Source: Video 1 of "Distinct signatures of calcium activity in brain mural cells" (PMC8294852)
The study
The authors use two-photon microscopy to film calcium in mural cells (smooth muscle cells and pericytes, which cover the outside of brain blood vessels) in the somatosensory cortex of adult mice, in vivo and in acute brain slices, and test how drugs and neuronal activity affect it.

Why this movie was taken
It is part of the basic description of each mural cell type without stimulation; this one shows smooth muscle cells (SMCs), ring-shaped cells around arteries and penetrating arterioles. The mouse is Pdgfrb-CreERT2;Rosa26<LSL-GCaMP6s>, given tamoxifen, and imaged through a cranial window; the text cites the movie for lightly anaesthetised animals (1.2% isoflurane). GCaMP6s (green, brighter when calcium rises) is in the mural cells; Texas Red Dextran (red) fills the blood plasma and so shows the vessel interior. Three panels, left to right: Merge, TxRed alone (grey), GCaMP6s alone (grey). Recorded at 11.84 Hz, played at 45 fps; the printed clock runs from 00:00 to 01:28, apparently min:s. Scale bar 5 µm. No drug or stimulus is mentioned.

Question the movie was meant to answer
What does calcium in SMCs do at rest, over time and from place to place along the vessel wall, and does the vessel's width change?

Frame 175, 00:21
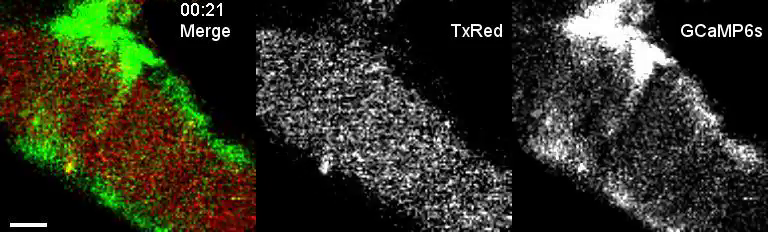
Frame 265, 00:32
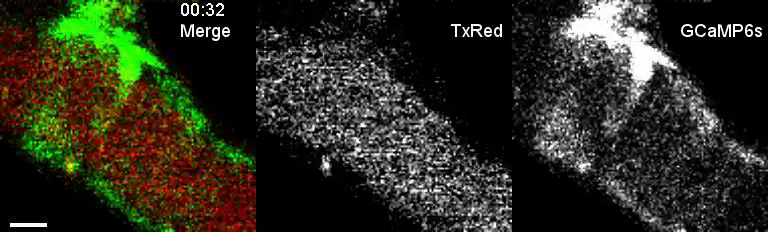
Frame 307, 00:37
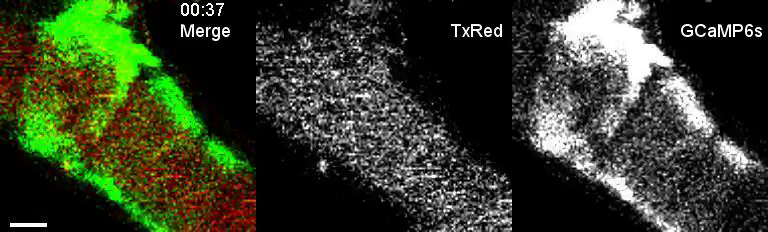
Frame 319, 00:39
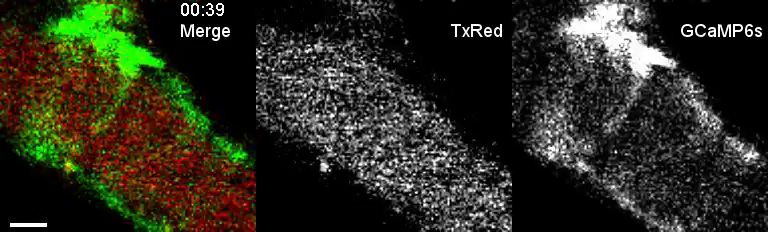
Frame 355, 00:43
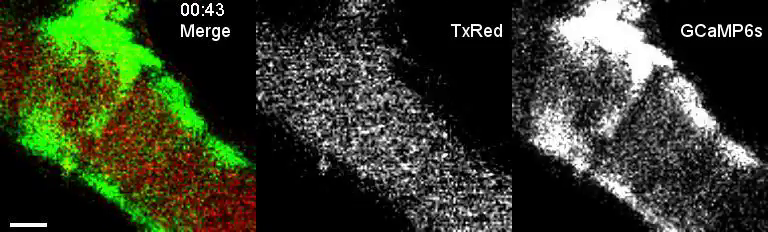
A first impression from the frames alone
Faint specks outside the vessel appear mainly when the vessel is tightly contracted. Seen: at 20 s a compact TxRed spot appears in otherwise dark tissue outside the wall, well clear of the retreating lumen. A similar one appears near 52 s (frame 427). Close-ups at 20, 61, 62 and 78 s show scattered faint signal outside the SMC block that is nearly absent in the wide vessel at 27, 73 and 75 s. The notes describe only the persistent spot on the opposite wall. Inference: contraction may pull a perivascular structure, such as an autofluorescent macrophage or a neighbouring cell, into the plane, or uncover it as the wall withdraws. If so, vasomotion moves perivascular tissue and the space around the vessel. Blur from brighter wall cells could explain diffuse green specks, but not easily a compact spot in TxRed.

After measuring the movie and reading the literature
Edge mask hides a speck until artery narrows
A tiny bright grain beside one mouse brain artery showed up in nine of the ten tightest contractions, largely because tissue outside the artery is blacked out in the published movie and the grain shifts across that fixed black edge, although some change in focus is likely too.

The artery tightens about 15 times in 88 s, each time just after smooth muscle calcium rises. The first reader saw specks outside the wall mainly in tight phases and suggested that contraction brings in or uncovers perivascular structures.

The compact spot is real. It returns in 9 of the 10 tightest contractions at nearly one place, and in none of the 16 dilations. The tenth tight contraction, at 83.6 s, lacks it. It is bright in both channels, far beyond a shift null, and not readily explained as crosstalk.

The tissue around it is not simply dark. It has been blacked out. Beyond borders made of straight pieces, a test patch is exactly zero in every frame, and the signal drops at the same place whether the vessel is wide or tight. The spot sits at this border. In 8 of 9 events it is last seen further out than at its innermost point. As the vessel relaxes, mean brightness holds until the spot nears the edge. On held-out frames, a moving spot behind a fixed mask beats a stationary spot that changes brightness in 2 of 2 splits.

The mask alone is not the full answer. Letting brightness vary as well improves prediction in 2 of 2 splits. Averaging over positions may produce that, but so may a change of focus. I therefore put edge crossing at about 70% as the main cause. That the speck survives behind the mask is inferred, and its identity is untested.

The fainter specks are mostly a matter of visible area. On the branch side, the strip outside the wall shrinks from 467 px per frame in the tightest vessel to 2 px in the widest. Density does rise modestly in the tightest bin, and a second fixed speck may contribute; on the opposite side green density falls.

Videos 2, 4 and 7 have no such mask. In Videos 2 and 7, 4 of 4 measured patches stay visible at all widths in their brighter channel, though one in Video 2 is affected by its own signal and lumen spill. Figure 2A seems to show this artery with black surroundings. A polygonal border ROI in Figure 2 supplement 3 suggests how the mask was drawn.

What remains is modest: one speck's visibility follows vasomotion. Tissue motion of 20-80% of wall motion is already measured around arterioles (PMC7441569). It cannot be sized here, because left-hand landmarks also shift by 2-3 px. Unmasked raw frames and fast z-stacks would decide.

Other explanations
1. Speck moves into the focal plane on contraction. For: free brightness improves held-out fit in 2 of 2 splits. Against as sole cause: fixed-position model is worst in 2 of 2; spot shifts outward before loss in 8 of 9 events. About 20% as main cause; likely contributory.
2. Withdrawing wall uncovers it. Against for the compact spot: it is clipped on its outer side and a dim gap separates it from the wall. About 5%. For the diffuse specks, opening of the strip between wall and mask is the main explanation.
3. GCaMP6s crosstalk or blur. Against: compact; follows diameter at zero lag (r 0.76). For: follows GCaMP6s almost as well 0.5 s late (r 0.77) and keeps a partial correlation of 0.22 with it (0.31 with diameter). About 3% for the spot; plausible for haze.
4. Noise: excluded by shift null and repeat position. Below 1%.
5. Whole-field shift or alignment instead of tissue drag. For: opposite-wall spot moves about 2 px left, outward, and a left-edge speck 3 px left; 2D alignment is in Methods. Right-hand specks move 7-8 px left, so it is not the whole motion. It leaves the mask conclusion intact but prevents measuring drag.

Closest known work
Nearest: PMC7441569 (opened). In awake mice tissue around penetrating arterioles moves with the wall, without delay, by 20-80% of wall displacement (21 vessels, 7 mice). Same: structures outside an arteriole move with its diameter. Differs: YFP neurons, dilations, no display mask.
PMC9941497 (opened): arteriole lumen, endfoot tube and perivascular space oscillate in sleep. Same: vasomotion involves the surroundings. Differs: line scans, no granule.
PMC10624656 (not opened; abstract only): lipofuscin-like autofluorescence in young mouse microglia; a lead on identity only.
Left as new: nothing biological established; only that this movie carries a fixed mask that shapes what appears outside the wall.

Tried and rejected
- Noise: rejected.
- Crosstalk for the compact spot: disfavoured.
- Fixed spot that only changes brightness: worse in-sample (192,747 vs 137,076) and in 2 of 2 held-out splits.
- Mask crossing at strictly constant brightness: also beaten, by movement plus brightness, in 2 of 2; my earlier claim was narrowed.
- "Density of diffuse specks does not rise": withdrawn for the branch side. It rises modestly in the tightest bin, and hits there cluster (variance/mean 3.0, most near x 177-188, y 76-84), so a second fixed speck is possible.
- Fading with time (bleaching) to explain the missing 83.6 s event: trend only (rho -0.44, p 0.10, n 15).
- Video 2 left patch is not a clean control: its green is brighter when narrow (250 vs 216) and its red rises with width (57 to 168, rho 0.77), probably lumen spill into the box.
- Measuring drag against wall motion: abandoned because of left-hand landmark shifts.

